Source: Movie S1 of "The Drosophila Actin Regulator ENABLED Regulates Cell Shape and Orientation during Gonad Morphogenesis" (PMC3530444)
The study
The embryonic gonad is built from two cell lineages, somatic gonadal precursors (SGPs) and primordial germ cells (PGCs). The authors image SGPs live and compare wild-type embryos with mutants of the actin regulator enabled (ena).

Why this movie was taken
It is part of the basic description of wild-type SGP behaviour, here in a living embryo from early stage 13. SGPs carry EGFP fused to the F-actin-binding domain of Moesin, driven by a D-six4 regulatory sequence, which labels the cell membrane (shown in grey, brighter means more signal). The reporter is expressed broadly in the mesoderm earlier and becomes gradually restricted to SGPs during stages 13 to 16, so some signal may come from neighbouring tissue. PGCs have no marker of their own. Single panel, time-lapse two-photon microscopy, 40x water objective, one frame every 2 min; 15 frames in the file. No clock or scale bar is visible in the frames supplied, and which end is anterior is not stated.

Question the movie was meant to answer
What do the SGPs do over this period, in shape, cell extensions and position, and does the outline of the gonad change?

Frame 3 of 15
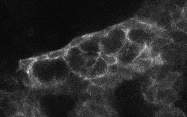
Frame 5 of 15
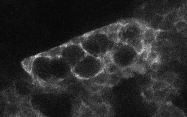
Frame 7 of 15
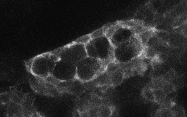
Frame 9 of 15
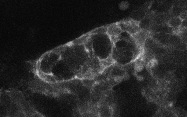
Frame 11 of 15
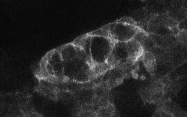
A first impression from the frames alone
A bright SGP-side patch is followed at the same place by a cluster of small round labelled bodies. Frames: a diffuse bright patch sits at this corner in frames 3-7. In frames 8-9 discrete round bodies, well below PGC size, appear at its edge. In frames 9-14 they cluster and change arrangement in the dark cavity, and some look ringed in frame 14. No other part of the gonad border does this. Known: male-specific SGPs strongly express Six4 and die behind the gonad in females; macrophages engulf dying embryonic cells and could carry labelled debris. Inference: reporter-positive cells may be rounding up, blebbing or fragmenting here, or a macrophage may hold labelled cargo. The sex and the posterior end are not known, so the cause is open.

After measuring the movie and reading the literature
Small beads appear beside one forming gonad
In one normal fly embryo, a smooth lobe of labelled tissue beside the forming gonad gives way within minutes to a few beads about 2 micrometres wide that shift about, possibly pieces of a dying cell, although death was not tested.

The tests that would establish cell death, engulfment, sex or depth need markers or z-stacks and cannot be run here. What follows separates what is seen from what is guessed.

Seen, in one event in one of three embryos: at the lower-right corner of the gonad in Movie S1 a smooth labelled lobe gives way, around frames 8-9, to small round bodies that shift position until the end. Local texture is 0.144-0.193 in frames 1-8 and 0.262-0.296 in frames 9-15, without overlap. Isolated bodies number 0 in frames 1-5, 1-2 in frames 6-8 and 1-3 in frames 9-15, so the count rises less abruptly than the texture. They are 4-7 pixels wide, about 1.5-2.7 um by the Figure 5 scale bar, against about 8 um for a germ cell. No saturation, splice or jump explains them.

Several measurements limit the first reading. The bright patch is not the source: it remains to the right of the bodies and becomes or adjoins a ringed cell. The corner is not unique by count: one other, non-overlapping box among 81 gains as many isolated bodies, although a tight cluster is seen by eye only here. Fading is weak, since only frame 15 falls below the early range, and gaps do not deepen. One of the bodies could not be tracked.

The cluster is absent by eye in 2 of 2 other embryo movies. In wild-type S2 a single bright cell at the same corner rounds up and leaves the plane, which may be related or may be a cell departing. The ena movie shows a smooth corner.

Debris of a dying reporter-positive cell is the best guess (about 50%), because bead size and rapid segmentation match fragmenting corpses described in fly embryos. Living tips crossing one optical plane are a serious rival (about 33%). Death of male-specific precursors in a female is only about 15% likely: the nearest paper opened, Clark et al. 2007, shows apoptosis-marker cells behind female gonads but infers that most such cells lack Six4-enhancer activity, and describes reporter-positive cells that join and leave. Other mesoderm carries the reporter too.

The source passages do not mention the event. Its Figure 5 stills bracket it, and the 30 min still holds one unmarked body. What remains new is a single live membrane view of beads appearing here, cause untested.

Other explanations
1. Living cells whose tips, blebs or protrusions enter a single optical section as tissue moves (about 33%). For: one plane, labelled lobed neighbours, isolated bodies rising in another box as well, little fading. Against: several separate beads of similar size at one place for about 12-14 min. Untested without z.
2. Migrating or detaching Six4-positive parasegment-13 cells (about 10%). For: Clark et al. saw a few strongly fluorescent cells arrive, some staying and some leaving; the S2 round cell fits. Against: S1 bodies are far below cell size.
3. Artefact, noise or light damage (about 7%). Against: no saturation or jump and a sustained texture change. Light-induced death cannot be excluded.

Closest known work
Nearest: PMC1885258 (Clark et al. 2007, opened by passages): same region, Six4-enhancer nuclear reporter, cites female msSGP apoptosis (DeFalco 2003), shows apoptosis-marker cells posterior to female gonads in still images, and describes cells that join then leave. Differs: nuclear not membrane reporter, and no live fragmentation in the passages read; its movies not seen. Left as new: only a membrane-level live view of beads forming at this corner in one embryo, cause untested.
PMC7612538 (opened by passages): live tracking of apoptosis and macrophage uptake, fragmenting corpses, stage 12-16; CNS and hemocoel, not gonad.
PMC10952863 (review, opened by passages): apoptotic bodies and vacuolated macrophages; no gonad passage returned.
PMC12264712 and PMC2148063: opened by term search; no relevant result beyond citing DeFalco 2003. DeFalco 2003 itself was not found.

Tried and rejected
Bright patch as source: rejected by tracking. Uniqueness of this corner by blob counting: not supported, one non-overlapping box of 81 rises as much, and blob detectors fire on junctions. Progressive fading: only the last frame is below the early range. Darkening of gaps: not found. Corner mean and CV as onset measures: no step. Tracking of the second body: failed. Thresholded area of the S2 round cell: captures it only partly. Sex from the bright right-end group in S3: suggestive only, not used.

